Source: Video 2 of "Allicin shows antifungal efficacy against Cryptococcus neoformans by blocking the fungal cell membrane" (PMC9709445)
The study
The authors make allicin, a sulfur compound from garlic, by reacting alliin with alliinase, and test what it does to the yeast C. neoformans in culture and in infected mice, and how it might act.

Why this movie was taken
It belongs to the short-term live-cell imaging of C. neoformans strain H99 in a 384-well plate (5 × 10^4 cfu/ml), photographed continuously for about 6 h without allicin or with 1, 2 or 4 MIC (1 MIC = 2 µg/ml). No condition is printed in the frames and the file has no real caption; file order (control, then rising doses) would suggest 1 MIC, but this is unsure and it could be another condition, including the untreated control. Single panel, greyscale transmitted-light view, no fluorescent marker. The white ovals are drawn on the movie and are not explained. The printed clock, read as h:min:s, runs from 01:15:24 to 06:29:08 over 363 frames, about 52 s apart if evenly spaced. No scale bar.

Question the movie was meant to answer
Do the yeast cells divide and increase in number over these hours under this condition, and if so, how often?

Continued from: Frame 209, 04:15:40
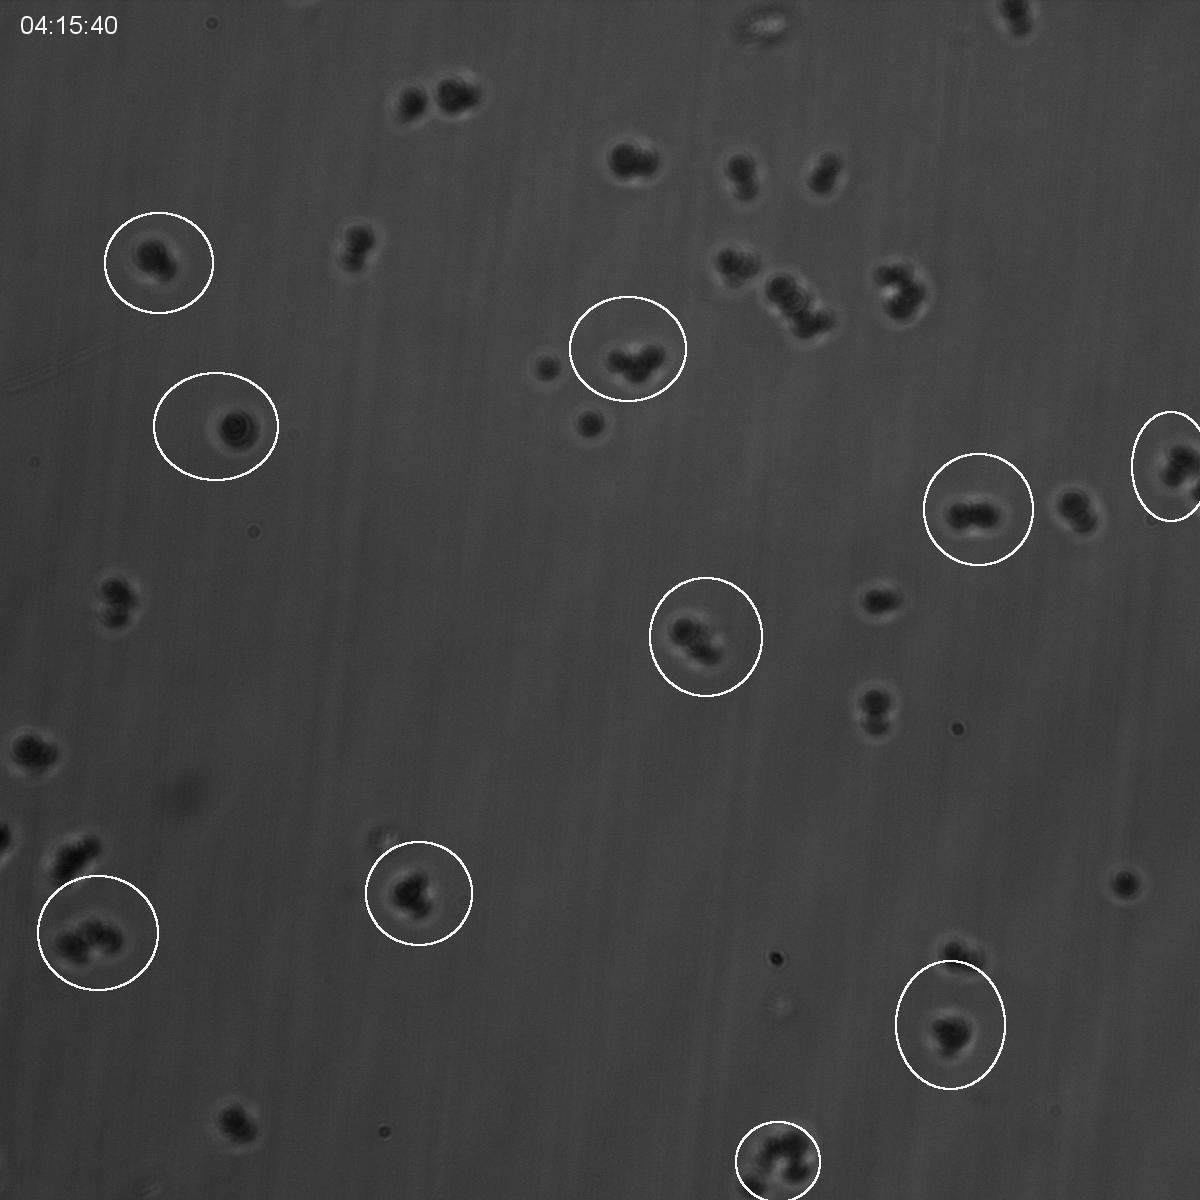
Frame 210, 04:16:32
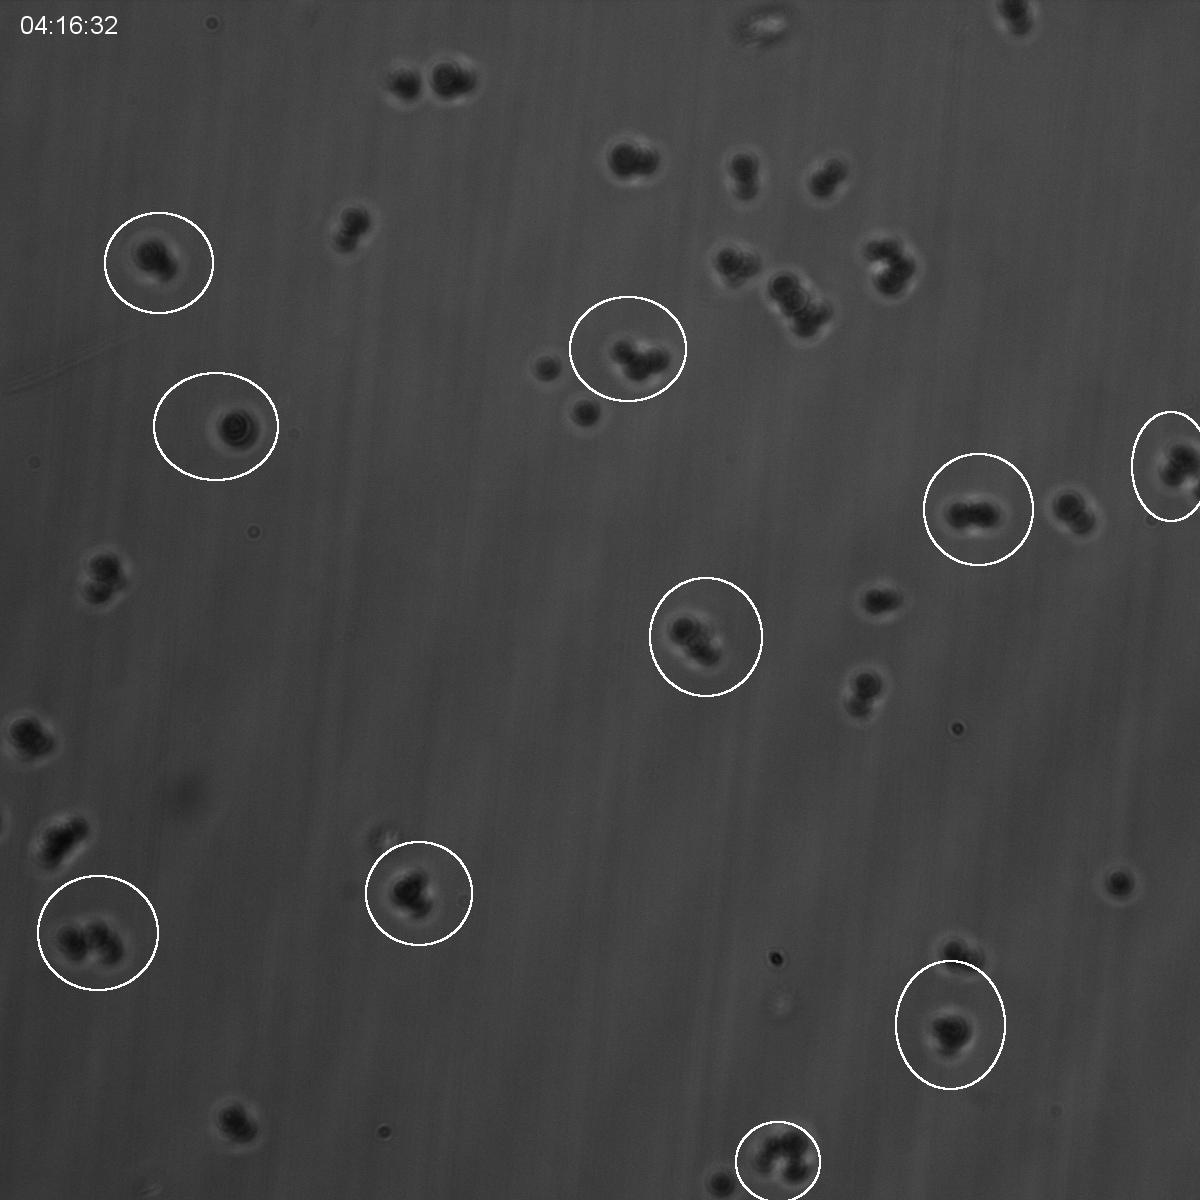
The yeast make no measurable progress through budding in these 52 seconds, as expected, but several more contacts are tested by flow. Near the bottom oval, a round cell now stands apart from the anchored group, where a dark edge touched that group's lower left before. It could be a daughter pulled free, but it could equally be a passing cell that had lodged there at the edge of view, so I would not count it as a birth.

The lower-left oval's anchored group bends between its left cell and its right-hand lobes without parting, suggesting a flexible wall or capsule contact there. The upper-middle oval's three-lobed group instead pivots with its lobes held together, as do the drifting budded cells and the large multi-lobed group, consistent with firmer attachment.

The freed round cell below the upper-middle oval drifts on unbudded. The second-left oval's cell also shows no bud, leaving prolonged G1, arrest or a hidden bud unresolved.

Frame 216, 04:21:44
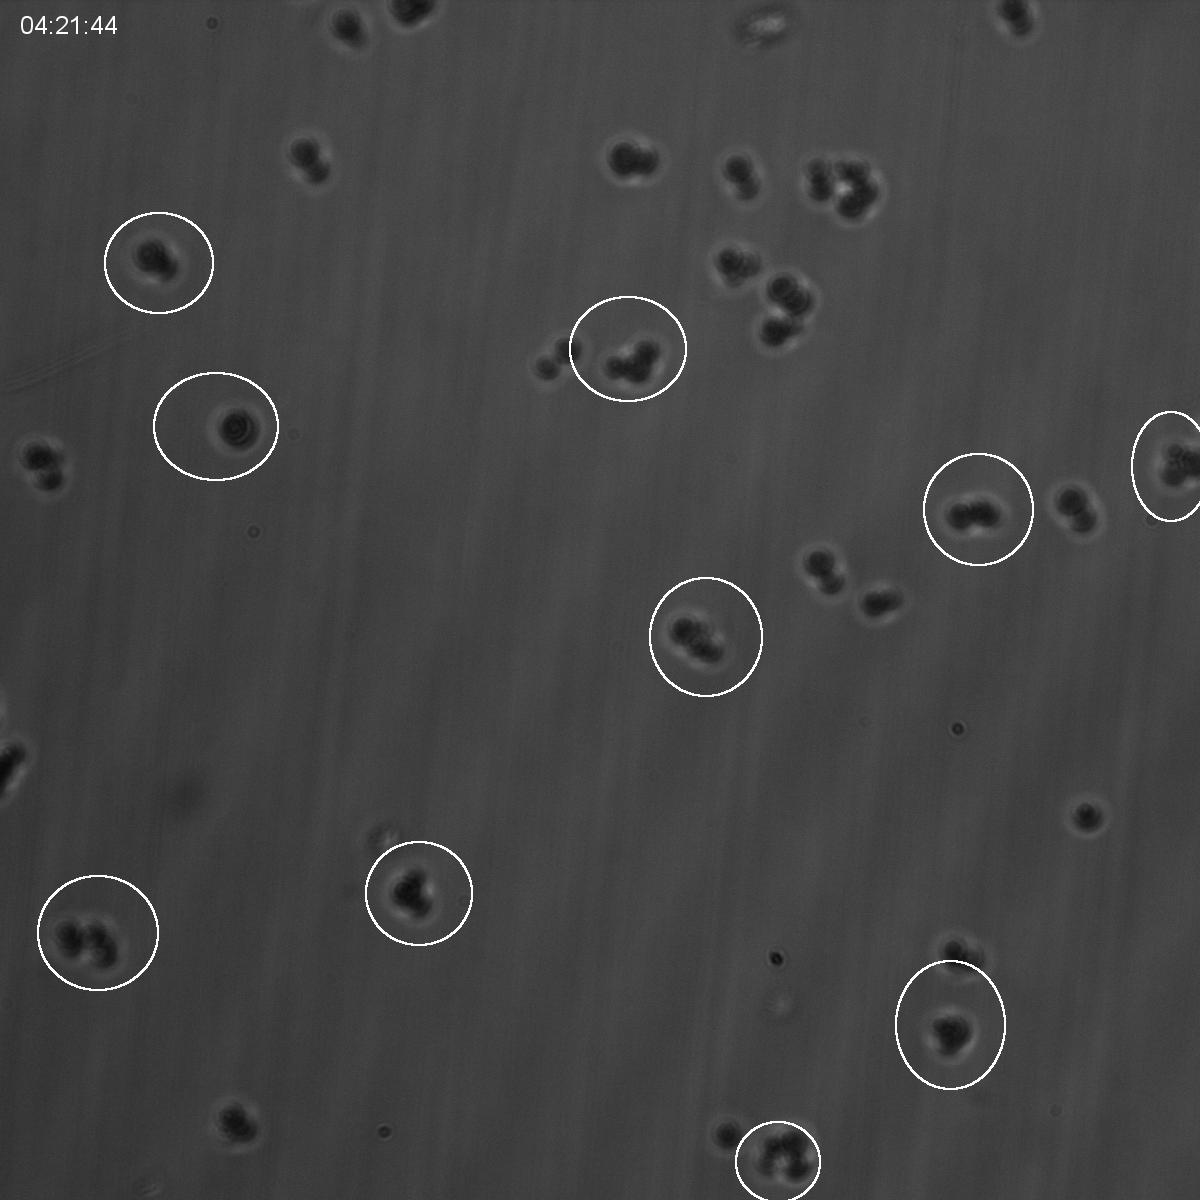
The yeast complete no division that I can follow over these five minutes, and flow settles some earlier doubts. The rounded and budded cells travelling together near the top, apparently the pair followed earlier, now drift steadily apart, so no wall bridge joins them. This supports loose neighbours, or at most a weak capsule contact that has since given way.

Beside the upper-middle oval, the freed round cell reaches the small stuck round cell and rolls up around it. The two now resemble a mother and bud, but contact made them, not growth. In the upper-right chain, the lower cell swings around its anchored partner, fitting loose adhesion, while the large multi-lobed group arrives intact against a budded cell. Another budded cell slides past its neighbour right of the central oval with its own bud still attached.

The round cell by the bottom oval creeps up the group's side, still of uncertain origin. Anchored buds are essentially unchanged, too briefly watched to suggest arrest, and the second-left cell still shows no bud.

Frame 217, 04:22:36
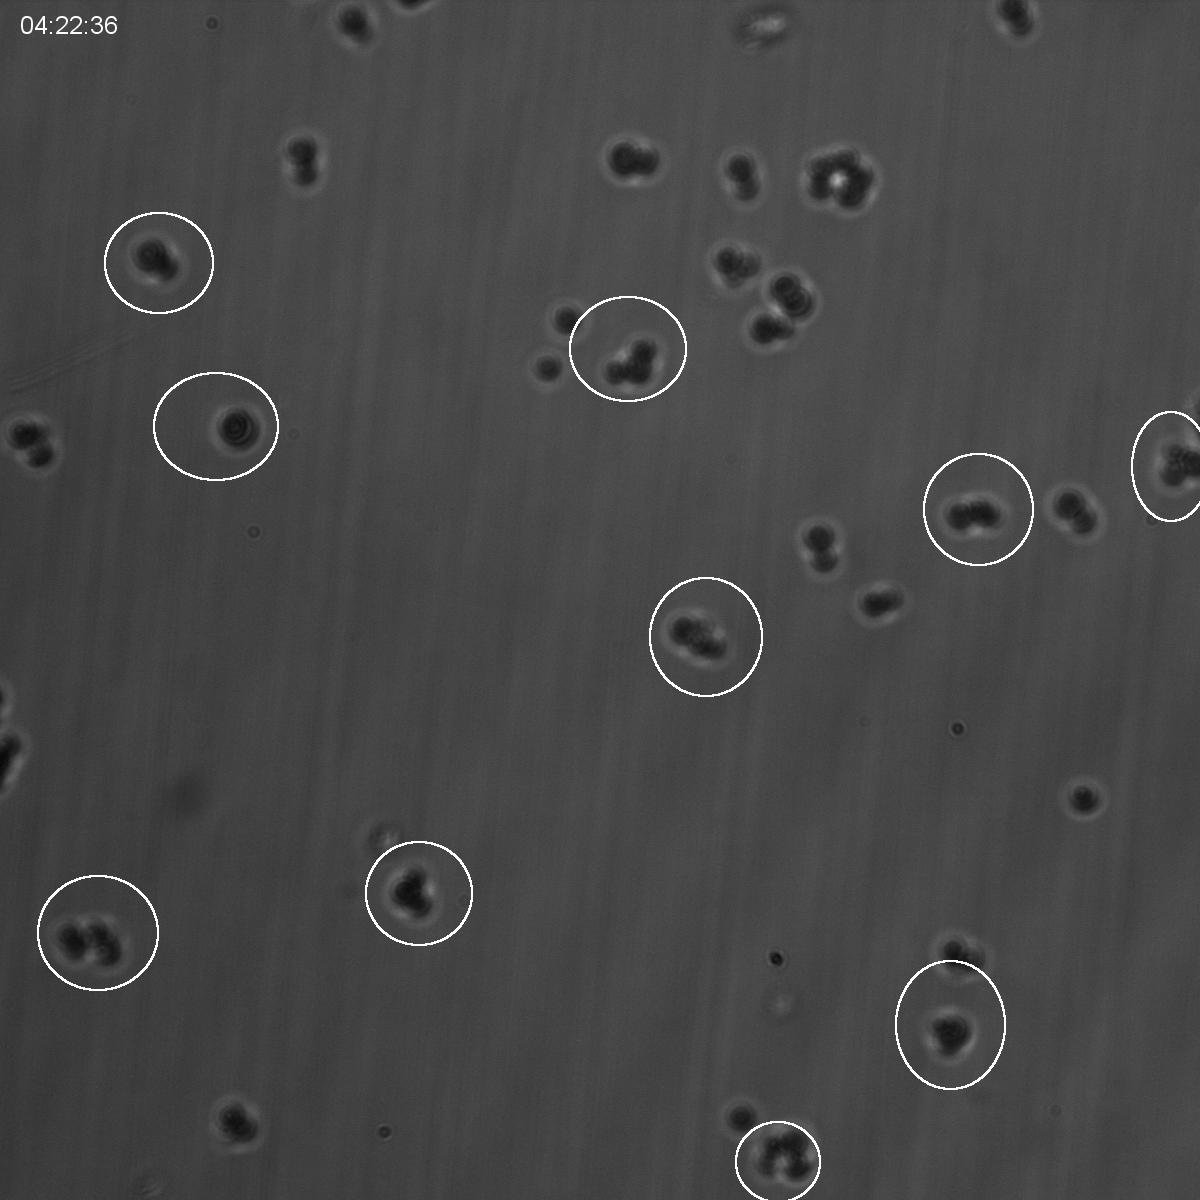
The yeast make no measurable progress through budding in these 52 seconds, but the pair that looked like a mother and bud beside the upper-middle oval comes apart. The freed round cell lifts off the small stuck one, which holds its place, and a clear gap opens between them. This confirms that they were briefly touching through capsule or wall and had not budded, so the gap is not a birth; neither cell shows a bud.

Elsewhere flow makes and shifts contacts. The large multi-lobed group closes against the budded cell it had reached, forming a compact ring, so its higher lobe number reflects collision. In the nearby chain, the lower cell swings farther around its anchored partner and keeps its own bud, again fitting loose adhesion. The budded cell drifting above and right of the central oval turns with its daughter still attached. By the bottom oval, the round cell keeps rolling along the group's edge without a visible neck, which favours a loose contact but leaves its parentage open.

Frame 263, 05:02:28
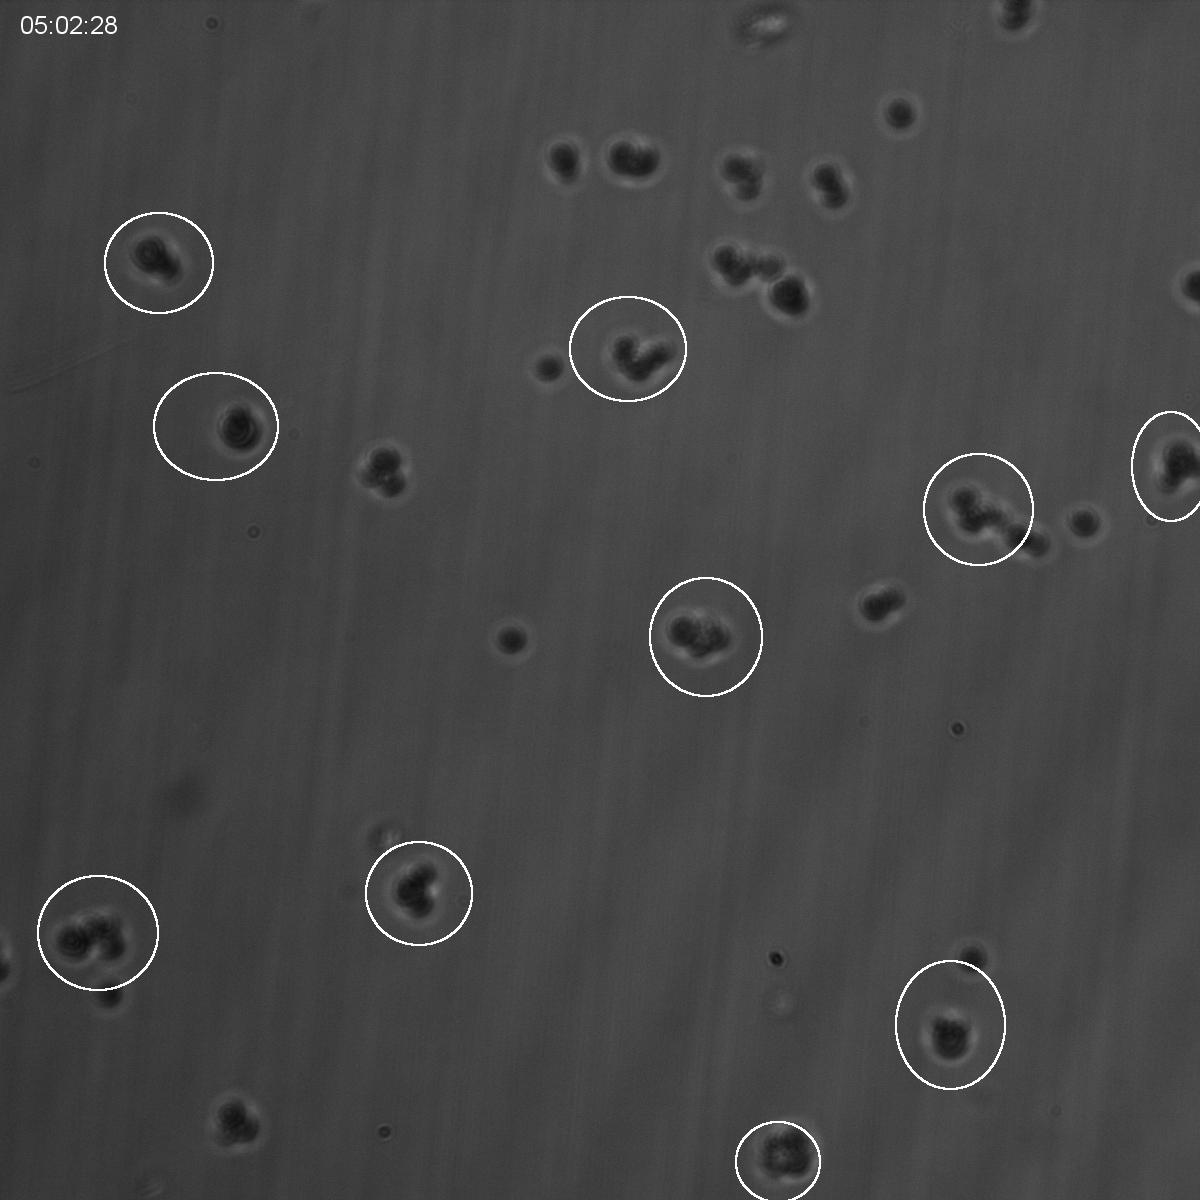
The yeast now release two daughters that had been attached for a long time. At about 04:24 the cell anchored at the top edge of the lower-right oval, which settled round and budded in view around 02:25, leaves its daughter behind. Three minutes later the budded cell just right of the right-hand oval, joined since it lodged there at about 03:33, does the same: in one interval the larger cell lifts off, leaving a small round cell where its bud lay. Both release the mother and keep the daughter stuck, so septation was probably finished and flow broke the remaining wall adhesion. Neither daughter buds by the end, over half an hour later, nor does the small cell by the upper-middle oval; all three fit G1.

Budding continues too. The right-hand oval's group lengthens by a new end lobe from about 04:35, before a drifting cell touches it, and in the central oval a new lobe swells from about 04:25 near where the earlier daughter left, with no arrival. The bud right of the central oval has become a clear second body.

The multi-lobed ring drifted off and left its budded neighbour behind, confirming collision. The bottom oval's round cell leaves unbudded, its parentage still open. Groups stay near 30 as flow carries cells away. The second-left cell shows no bud in outline, yet it is still enlarging and has a dark patch off its centre, so a bud overlapping it along the line of sight is likely.

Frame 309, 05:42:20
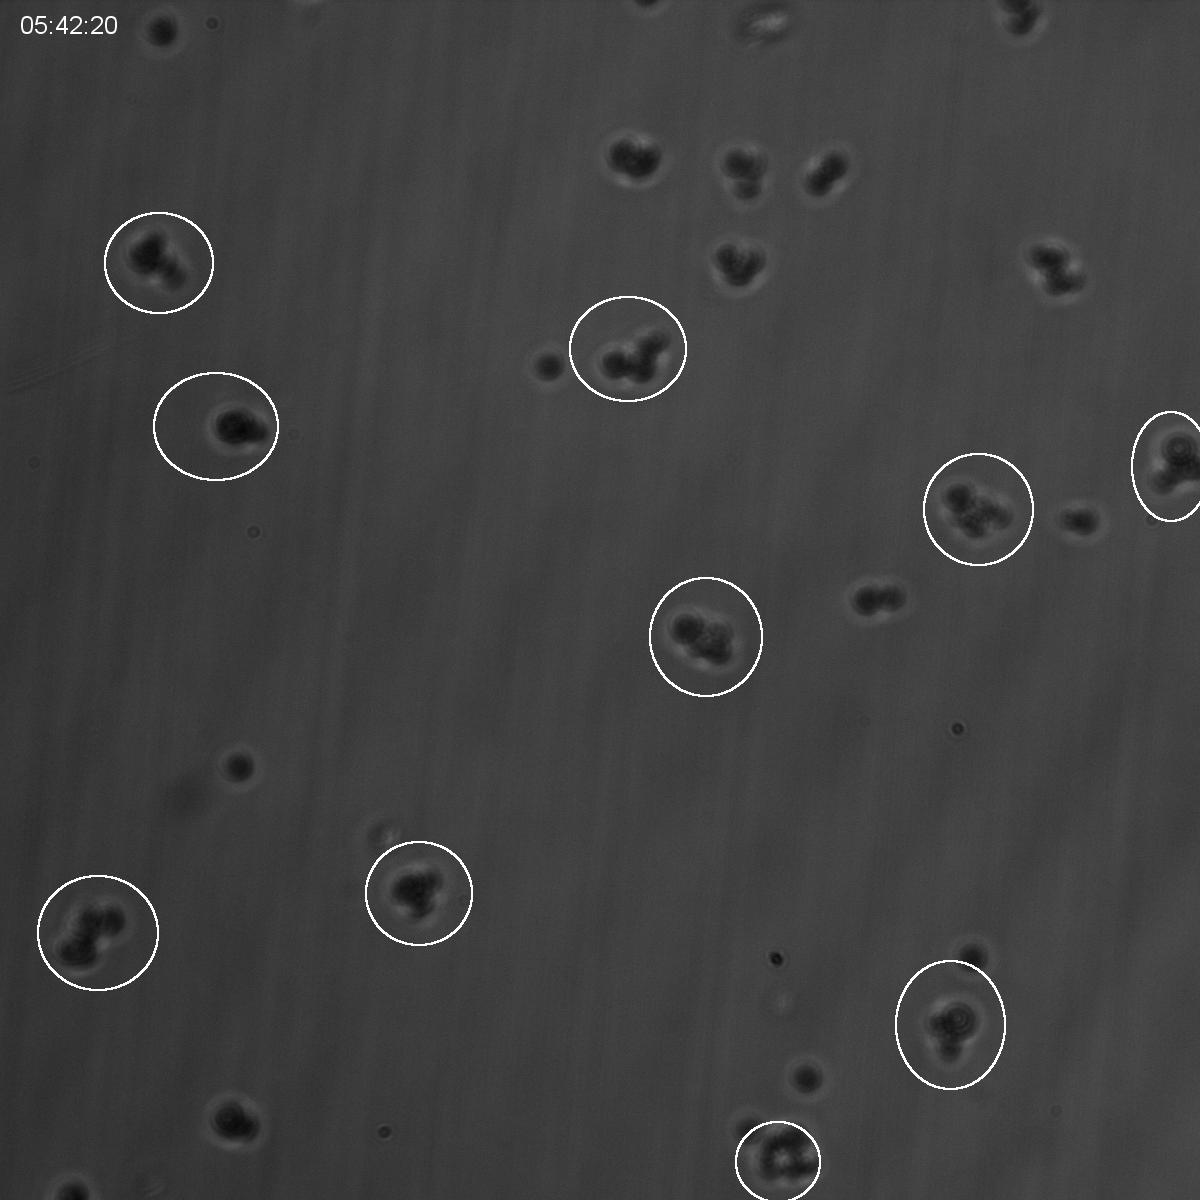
The yeast now show new budding in two places I had followed as round. The small daughter right of the right-hand oval stays round until about 05:20, then gains a projection that becomes a clear bud with no arrival seen. It took roughly 55 minutes from release to budding, consistent with growth through G1 into a second cycle. The second-left cell's dark patch pushes out at its upper edge from about 05:18, then swings to its right side at about 05:37 without any visitor. It was therefore a bud partly hidden behind the cell, which argues against arrest.

The right-hand oval's group gains a lower lobe at about 05:20, after its visitor has left, consistent with further budding. The lower-right group rolls onto its side at about 05:28 and shows lobes that had been stacked out of sight, and the upper-left cell looks more lobed, though tilt and focus could contribute. The small cell by the upper-middle oval stays round, as does the one at the top edge of the lower-right oval, in long G1 or arrested.

I can follow no separation: the round cell near the bottom oval drifted in at about 05:30, touched the group and moved on. Groups stay just under 30, so division still adds cells mainly within attached groups.

